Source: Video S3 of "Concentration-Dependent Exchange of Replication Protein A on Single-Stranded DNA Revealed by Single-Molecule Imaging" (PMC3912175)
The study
The authors use DNA curtains and total internal reflection fluorescence microscopy to watch purified budding yeast replication protein A (RPA), a single-stranded DNA (ssDNA) binding protein, on individual ssDNA molecules in a flow chamber, and ask how it behaves with and without free protein in solution. No cells are filmed.

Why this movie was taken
It is the two-colour test with differently labelled RPA. Long ssDNA made from an M13 template is unlabelled; it is held at its 5′ end at a chromium barrier and at its 3′ end on exposed chromium pentagons (double-tethered), with neighbouring molecules at least about 1 µm apart. The curtain is first coated with RPA-eGFP (green), then receives alternating injections of 100 nM RPA-mCherry (magenta) and 100 nM RPA-eGFP, in 150 mM KCl. Colour reports which labelled RPA is present; free protein can add background. The analysed segment between barrier and anchor is about 11 µm. No clock or scale bar is visible in the frames supplied; the frame interval and injection times are not stated for this movie, and many frames are repeats.

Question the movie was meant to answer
Does the RPA on the ssDNA change when differently labelled RPA is injected, and if so how, where and how fast?

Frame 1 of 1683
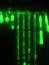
Single-stranded DNA here is wrapped end to end in replication protein A, the heterotrimer (Rfa1, Rfa2, Rfa3) that in cells covers ssDNA exposed during replication and repair, shielding it from nucleases and removing hairpins. From other work, each trimer grips roughly 20 to 30 nucleotides through several OB-fold domains with very high affinity, yet it must give way to proteins such as Rad51. Because the DNA is unlabelled, the near-continuous RPA-eGFP lines running from the barrier toward the pentagon anchors are the protein coat itself. Four molecules are stretched along most of the field, so RPA must be distributed along nearly their whole length; brighter spots on them are probably places where the strand is less extended or holds more protein. The shorter, much brighter bodies near the barrier and to one side carry more RPA per unit length, probably because they are slack, incompletely tethered or several strands together.

RPA-mCherry is essentially absent from the strands, and the space between them is dark, so little free RPA-eGFP contributes. This is the starting state: one coat, one label. The coming RPA-mCherry injection asks whether bound RPA stays put or yields to free RPA, and whether any replacement spreads from ends or occurs all along the strand.

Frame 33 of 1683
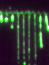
Free RPA-mCherry has now reached the curtain, and it is already associating with the coated ssDNA. Until just before this frame the RPA-eGFP coat held its pattern with no clear loss, as expected if bound RPA rarely leaves when little free protein is present. Then the mCherry background rose across the chamber, and the strands paled from nearly pure eGFP to a mixed signal. The mCherry gain on the DNA exceeds the haze between molecules, so free protein in solution probably does not explain all of it.

The mixed signal appears along whole strands with no front advancing from barrier or anchor, which suggests entry at many internal sites. RPA-eGFP is still abundant, so this is at most early replacement; mCherry could also be filling gaps or joining partly released trimers. The bright body hanging below the barrier also lengthens slightly, probably from altered flow or added RPA opening residual folds.

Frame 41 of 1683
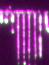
RPA-mCherry is now loading heavily onto the ssDNA, and within a few frames the double-tethered strands go from mostly eGFP to strongly mCherry. Free RPA-mCherry also raises the background, but the strands gain far more than the gaps between them, so most of the new signal is probably bound protein. It rises along whole strands with some unevenness and no advancing front, supporting entry at many internal sites. Bright spots hold their positions, so there is no sign of the coat sliding.

RPA-eGFP has not clearly disappeared: strands remain pink and the dense bodies turn nearly white, carrying both labels. Probably, bound trimers briefly release some of their DNA contacts, letting free RPA in before the old trimer leaves. Filling of bare gaps remains possible until eGFP loss is clear.

The bright hanging body lengthens markedly and a shorter one extends too, so these probably have a free end, stretched as RPA opens remaining folds or by stronger flow.

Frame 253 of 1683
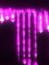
The RPA coat has largely changed identity: the double-tethered strands now carry mainly RPA-mCherry, and most of their RPA-eGFP is gone. Free RPA-mCherry first flooded the chamber and has since mostly washed out, so the gaps are much darker while the strands stay bright: the mCherry is bound rather than haze. The eGFP, flat before mCherry arrived, dropped steeply between about frames 40 and 64 and then only slowly. Losing eGFP while gaining mCherry argues against simple gap filling and favours replacement, with incoming RPA probably taking DNA that bound trimers transiently release. In other work, free protein likewise greatly speeds the otherwise very slow departure of RPA from ssDNA (PMC12214019). The switch ran along whole strands with no visible front, though mCherry saturates the display for much of the exposure and hides its end point. The eGFP share left is about as small as the false mCherry share of the pure eGFP coat, so leftover eGFP cannot be claimed.

The hanging body collapsed toward the barrier, swayed, then partly re-extended, while the double-tethered strands stayed stretched. This fits a free end following a flow pause and restart, so its earlier lengthening probably owed more to flow than to unfolding. It keeps a paler, mixed signal, perhaps because dense DNA exchanges less completely.

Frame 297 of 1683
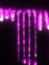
The RPA-mCherry coat stays on the ssDNA, but its signal fades along all four double-tethered strands. The gaps darken too as the last free RPA-mCherry leaves, yet this haze is the smaller part: mCherry standing above the gaps falls by about a third on three strands and by nearly half on the one beside the dense bodies. Photobleaching probably explains much of that. Slow dissociation could contribute and cannot be separated here, although the earlier RPA-eGFP coat held steady without free protein, and in other work RPA leaves ssDNA very slowly unless free protein is present (PMC12214019).

The strands look paler, most clearly toward their anchored ends. Their eGFP does not rise but falls slightly, and no eGFP haze appears, so the paler tone comes from fading mCherry rather than new eGFP binding. Bright spots keep their places relative to the barrier and no front moves along the DNA, so the coat is not visibly sliding or peeling from an end. The fade is far slower than the entry of RPA-mCherry, which took only a few frames, but it means that a fall in old label does not by itself show exchange.

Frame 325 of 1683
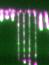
Free RPA-eGFP has now entered the chamber, and the ssDNA begins to swap its coat back. The RPA-mCherry strands kept fading, by a further tenth or so, until the eGFP haze appeared between them. They then paled and, within a few frames, turned to a nearly even mix of both labels. The strands clearly outshine the haze, so much of the new eGFP is probably bound. This second response, with the labels reversed, makes a label-specific effect or simple filling of initial gaps less likely, and supports binding driven by free protein.

The change runs along all four double-tethered strands with no clear front, and bright spots keep their places, again fitting entry at many internal sites. RPA-mCherry is still present, so replacement is incomplete, and because mCherry was already fading its loss cannot yet be credited to incoming RPA.

Signal at the barrier and the pentagon anchors stays richer in mCherry, perhaps because RPA stuck to the surface there exchanges poorly. The dense hanging bodies turn white with eGFP-rich lower tips, so they too take up new protein.

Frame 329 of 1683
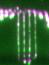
RPA-eGFP keeps joining the coat on the ssDNA. The double-tethered strands gain a little more eGFP along most of their length, reaching a roughly even mix of the two labels, while their RPA-mCherry hardly falls in these few frames; the mCherry tint is now clearest near the barrier. The eGFP haze has risen too, so part of the gain is free protein, but the strands still stand out above it. Entry of new RPA therefore runs ahead of any visible loss of the old. Bright spots stay in place and no front advances, again consistent with exchange at many internal sites.

The long dense body hanging from the barrier abruptly shortens to less than half its length, and its neighbours on the other side shorten slightly, while the double-tethered strands remain stretched. Free-ended DNA probably recoils as flow weakens, as it did earlier; a sudden release of one attachment is also possible for the long one. This is therefore not good evidence that RPA compacts the DNA. Its tip is richer in eGFP than its barrier end, perhaps because mCherry stuck near the barrier exchanges poorly.

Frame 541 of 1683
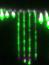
The RPA coat has now swapped back: the double-tethered ssDNA carries mainly RPA-eGFP, and most RPA-mCherry is gone. The strands lost most of their remaining mCherry tint early, under free RPA-eGFP, then changed little until the haze washed out. They stay bright over dark gaps, so this eGFP is bound; their modest dimming fits loss of background plus some bleaching. With the labels reversed, the same outcome strongly favours replacement over gap filling or a tag effect, although bleaching could add to the mCherry loss. No front crosses the strands, and bright spots stay put. The strand beside the dense bodies looks paler, perhaps keeping some mCherry.

Barrier mCherry also faded greatly, weakening my earlier idea that RPA there exchanges poorly. The dense bodies remain whitish, so they probably retain both labels. The collapsed one re-extends as the haze begins clearing, supporting restored flow on a still-tethered, free-ended molecule.

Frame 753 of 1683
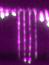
The RPA coat is turning over a third time: free RPA-mCherry has returned, and the double-tethered ssDNA has gone from mainly RPA-eGFP to mostly RPA-mCherry. The eGFP coat only dimmed slightly before the mCherry haze arrived. The strands then took up mCherry within about 10 to 15 frames of the haze, carrying both labels, and deepened more slowly toward mCherry. The haze had a similar strength early and late in this deepening, so it mostly reflects eGFP loss. That eGFP falls no faster than it did before the injection, however, so bleaching could explain much of it and displacement is not shown separately. Bound mCherry holds steady through the incubation instead of fading as it did after the first washout, which fits free RPA continually renewing the coat.

Again no front crosses the strands, and most bright spots stay put. Replacement is uneven: pale patches near the anchors and the paler strand beside the dense bodies probably keep more eGFP. The dense bodies remain white, richest in mCherry toward the barrier, so they still carry both labels. Barrier signal also regains mCherry, further weakening my idea that RPA there exchanges poorly.

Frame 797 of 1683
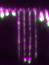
Free RPA-mCherry is washing out of the chamber, and the ssDNA is left with a mixed coat of both labels. The haze falls by more than half, and the double-tethered strands pale but still stand out over darkening gaps, so the remaining signal is bound protein. Part of the paling is lost haze; the rest is on the DNA, where mCherry above the gaps drops by about a sixth to a third, while eGFP falls by about a tenth. The eGFP share was already higher than after the first mCherry round before this washout began, so this third turnover looks less complete than the first, with RPA-eGFP probably still on the DNA.

The mCherry had held steady while free RPA-mCherry was present and fades once that supply leaves, as in the first washout. Bleaching without renewal probably explains this, though slow dissociation cannot be excluded. No eGFP haze fills the gaps, so the paler tone reveals retained RPA-eGFP rather than new binding. The fade runs along whole strands with bright spots in place, again without sliding or end-peeling. The dense bodies hold their length, and their eGFP-rich tips become clearer as mCherry falls.

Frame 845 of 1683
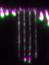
The ssDNA keeps a mixed RPA coat while the last free RPA-mCherry leaves the chamber. The gaps between strands darken gradually from a faint mCherry haze to almost nothing. The double-tethered strands lose their mCherry tint over the same period and reach a nearly equal signal from both labels, so both are still bound, though display scaling prevents a reading of their true ratio.

The loss is more than haze: mCherry standing above the gaps falls by about a third, and eGFP by roughly a tenth to a fifth. It runs along whole strands with bright spots in place, so the coat shows no sliding or peeling from an end. Faster loss of mCherry than of eGFP from the same coat, with no competitor arriving, is most simply explained by mCherry bleaching; slow dissociation remains possible.

A weak eGFP glow becomes clearer around the dense bodies, but no haze fills the lower gaps. This is more likely retained eGFP in these RPA-rich bodies, unmasked as mCherry falls, than clear arrival of free RPA-eGFP.

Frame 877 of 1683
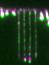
Free RPA-eGFP has just re-entered the chamber, starting a fourth challenge to the coat. Until then, with almost no free protein, the mixed coat kept its pattern but went on fading: mCherry above the gaps fell by about a fifth and eGFP by about a tenth, with bright spots in position. No new label entered during that stretch, and unequal fading of two labels in one coat again looks more like bleaching than wholesale release of RPA.

Within the last few frames, eGFP haze filled the gaps and even the area beyond the barrier, and the strands took on its tint along their whole length. Their eGFP above the gaps has not risen yet, so free protein explains the change. New RPA has therefore not visibly bound, and neither replacement nor competitor-driven RPA-mCherry loss can be claimed.

The haze appeared abruptly and everywhere, whereas the earlier glow stayed near the dense bodies, supporting my reading of that glow as retained eGFP. These bodies keep their length, and their tips become more eGFP-rich.

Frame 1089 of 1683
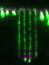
The RPA coat has turned over a fourth time. The double-tethered ssDNA now carries mainly RPA-eGFP, and the free protein has largely washed out. Early in the interval, under strong eGFP haze, eGFP above the gaps rose by half or more along the strands, lagging the haze by roughly 10 to 15 frames, then changed little. They stay bright as the gaps darken, so the gain is bound RPA. The label balance returns close to that of the original eGFP coat on three of the four strands, which favours replacement. The mCherry itself falls no faster than it was already fading, however, so bleaching may account for much of its loss. Entry of new RPA clearly tracks free protein; release of the old does not visibly do so here.

The change shows no front, and bright spots hold position. Exchange is uneven, since the strand beside the dense bodies stays paler, as do the barrier ends, probably retaining mCherry.

The dense bodies lose mCherry too but remain whitish. One swings aside toward its neighbour during the incubation, then hangs straight again shortly before the haze clears, which fits paused and restored flow acting on a free-ended molecule.

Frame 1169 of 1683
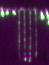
Free RPA-mCherry has just re-entered the chamber, starting a fifth challenge to the RPA coat. For most of the interval, with little free protein left, the double-tethered ssDNA kept its mainly RPA-eGFP coat, but its eGFP above the gaps fell by about a sixth to a third as the faint haze cleared. Bleaching without renewal by free protein probably explains much of this, perhaps with some dissociation; no new label entered until competitor arrived.

Then, at the end, mCherry haze filled the gaps and the area beyond the barrier, and the strands took on a pale mixed signal along their whole length. Most of this shift is haze over retained eGFP. The strands farther from the dense bodies already gain somewhat more than the gaps, so RPA-mCherry binding has probably begun, but eGFP loss cannot be claimed yet. No front is visible, and bright spots hold position.

The dense bodies whiten, most at their barrier ends, while some tips stay eGFP-rich. The mCherry patch at the anchors has blocky compression edges, so I withdraw my earlier inference of poorly exchanging RPA there.

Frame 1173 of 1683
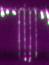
RPA-mCherry is now joining the coat as its free concentration keeps climbing. The haze between the double-tethered ssDNA molecules deepens, and the strands shift to a clearer mCherry tint while standing out further above the gaps. Their total gain is about twice that of the haze, so roughly half of it is new bound RPA and the rest free protein. The strands carry both labels in nearly equal strength and their eGFP has not fallen, so new RPA enters before any visible loss of the old. This fits incoming RPA taking transiently released DNA before the old trimers have fully left, although filling of small gaps would look the same at this stage.

The tint rises along whole strands at once, somewhat unevenly, with bright spots in place and no front from barrier or anchor.

The dense bodies also take up mCherry: their lower parts turn from eGFP-rich to nearly white, although one outer tip stays eGFP-rich. The eGFP glow around them shrinks, which could reflect early eGFP loss, but strong signal and display scaling leave this uncertain.

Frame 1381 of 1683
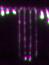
The RPA coat has been through a fifth exchange and is left carrying both labels. Under free RPA-mCherry, the double-tethered ssDNA quickly gained mCherry along whole strands, then changed little at similar haze, so most of the entry came early. The four strands reached a similar balance of labels; the one beside the dense bodies was dimmer in both rather than richer in eGFP. Bright spots held their places and no front appeared.

The haze then brightened briefly and washed out, and the strands faded over much darker gaps. Most of the lost mCherry tint was haze, while mCherry above the gaps fell by about a quarter, probably through bleaching once the supply of free protein left. The eGFP share was already substantial during the incubation, so replacement looks incomplete, as in the third round.

One dense body swung sideways until it met its neighbour, then hung straight just as the haze brightened, which fits flow pausing and restarting on a free-ended molecule. The eGFP glow around these bodies returned as mCherry cleared, so its earlier shrinkage was probably masking, not eGFP loss.

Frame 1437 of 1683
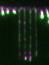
Free RPA-eGFP has just re-entered the chamber, starting a sixth challenge to a coat that still carries both labels. For most of the interval free protein was scarce and the double-tethered ssDNA kept a coat along its whole length, with bright spots in place, but the signal faded. The gaps lost their remaining mCherry haze, and mCherry above the gaps also fell by about a third to nearly a half, while eGFP fell by roughly a fifth. The faster loss of mCherry fits bleaching better than release of whole stretches of coat, though slow dissociation cannot be excluded.

At the very end, eGFP haze filled the gaps and the area beyond the barrier, tinting the strands too. Their gain does not clearly exceed the haze, so new binding is likely from earlier rounds but not shown yet, and competitor-driven RPA-mCherry loss cannot be claimed.

The dense bodies kept their length. Their tips and surrounding glow became more eGFP-rich before the haze arrived, again fitting retained RPA-eGFP unmasked as mCherry dims.

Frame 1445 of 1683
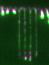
Free RPA-eGFP is still climbing in the chamber, so the haze last reported was only the leading edge of this sixth injection. The gaps and the area beyond the barrier brighten steadily, while the double-tethered ssDNA goes from neutral grey-green to a clearer eGFP tint along whole strands. The strands stand out less above the haze than before, so their gain is no larger than the free protein would add. Incoming RPA has probably begun taking transiently released DNA, as in earlier rounds, but bound exchange is not yet shown here.

RPA-mCherry loss cannot be claimed either: the mCherry tint near the barrier and at the tops of the dense bodies turns paler, but added eGFP haze alone could do that. No front appears, and most bright spots keep their places. The dense bodies hold their length, so flow is probably still running and delivering protein.

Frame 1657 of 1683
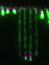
The RPA coat again carries mainly RPA-eGFP on the double-tethered ssDNA after a sixth challenge. The strands gained eGFP early in the interval, rising by about half or more above the gaps while the haze between them rose little, so new bound RPA-eGFP, which I could not claim at the last note, is now clear. They changed more slowly during the incubation, then dimmed as the haze brightened briefly and washed out. They still stand above nearly black gaps, so the remaining eGFP is bound; lost haze plus bleaching probably explains most of the dimming. The weak RPA-mCherry barely changes while eGFP enters and only declines later, so displacement itself is inferred from the new balance of labels rather than seen as a matched loss.

Entry again shows no front, and most bright spots hold position. The strand beside the dense bodies and the barrier ends stay paler, probably retaining RPA-mCherry.

The dense bodies lose mCherry tint at their tops and become more eGFP-rich, so they exchange too, or their mCherry bleaches. One leans sideways during the incubation and hangs straight as the haze brightens, again fitting paused and restored flow on a free-ended molecule.

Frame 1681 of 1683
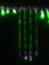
The RPA-eGFP coat now simply persists: with free protein almost gone, the double-tethered ssDNA keeps its mainly eGFP signal over dark gaps, dimming at most slightly. Bright spots hold position, and nothing slides or peels from barrier or anchor. The movie thus ends as each earlier washout did in one respect: no new label enters without free protein. Earlier coats faded more than this one, mCherry faster than eGFP, so bleaching and slow release could not be told apart there. Across six alternating injections, entry of new RPA depended on free RPA and occurred along whole strands, which supports exchange at many internal sites, probably through partial release of a trimer's DNA contacts. Bleaching and haze prevent exact rates or completeness from being read here.

The strand beside the dense bodies loses some eGFP along its lower half, although no RPA-mCherry is arriving. Local eGFP bleaching or loss is possible, but colour compression in this dim signal is also likely, so my earlier reading of its paleness as retained RPA-mCherry is weaker than I implied. The dense bodies keep their length, consistent with steady flow.

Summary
RPA, a three-subunit ssDNA-binding protein, coats each double-tethered strand through several DNA-binding domains. At frame 1 this coat is RPA-eGFP, stable with little free protein. Free RPA-mCherry arrives at about frame 31, loads heavily by 41, and remains bound after washout at 253, with most eGFP gone. Further injections follow about every 281 frames. RPA-eGFP arrives near 313 and dominates by 541. RPA-mCherry returns near 592 and holds steady while free protein lasts, but washout leaves a mixed coat by 845. RPA-eGFP returns near 874 and dominates by 1089. A third RPA-mCherry injection, near 1159, again leaves both labels by 1381. RPA-eGFP returns near 1438, dominates by 1657 and persists at 1681. Between injections the coat fades, mCherry about twice as fast as eGFP, probably largely by bleaching. Incoming RPA probably captures DNA that bound trimers briefly release, then displaces them. In cells, this could keep ssDNA covered while letting the coat be remodelled. Times are frame numbers because no interval is given.

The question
Yes: differently labelled free RPA enters the coat every time, with the labels in either order. The clearest evidence is bound signal after washout: frame 1 against 253, then 541, 1089 and 1657–1681. New label enters only when free protein is present, within roughly 3 to 15 frames of the haze, and rises along each whole strand at nearly the same time, which fits many internal sites. Displacement is best shown in the first round, where eGFP was flat and then fell steeply (about frames 40–64). In later rounds the old label falls no faster than it was already fading, so its loss cannot be separated from bleaching. The result agrees with other work in which free protein greatly accelerates the very slow dissociation of RPA (PMC12214019). The movie therefore answers whether and broadly where clearly, but how and how fast only partly. Haze, display saturation, compression and unstated timing prevent rates, completeness or a molecular mechanism from being measured.

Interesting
First, the most conspicuous bright spots on the stretched strands keep their places relative to the barrier while the protein changes (frames 1, 325, 845, 1681); the whole field drifts slightly, carrying barrier and spots together. The DNA, through residual folds or local slack, may therefore set them, rather than long-lived protein clusters. Confidence is moderate. Different sequences, forces or salt should move or remove them.

Second, the hanging dense body beside the strands lengthens greatly as the first RPA-mCherry arrives (frame 46), collapses at 49, and after each flow pause re-extends less than before, ending at about a third of its starting length (1, 169, 448, 1681). Double-tethered strands keep theirs. Strand breakage, protein-linked compaction or weaker flow could explain it; human RPA can co-condense with ssDNA (PMC13255724), but nothing here tests that. The shortening is clear; its cause is uncertain. Constant flow, lower laser power and no-injection controls would separate these.

Third, the labels behave asymmetrically. Each RPA-eGFP round brings most strands back close to the starting balance of labels, whereas the second and third RPA-mCherry rounds leave mixed coats (845, 1381), unlike the first (253). Exposure was similar in all rounds, and the eGFP left after the later mCherry rounds was not clearly greater in amount; bound mCherry was weaker. Dimmer or bleached mCherry is therefore as likely as a slowly exchanging RPA fraction, though such a fraction is plausible, since only 75–80% of RPA exchanged on short ssDNA in other work (PMC12214019). Confidence is low. Swapping label order, using photostable dyes and measuring raw channels would test it.

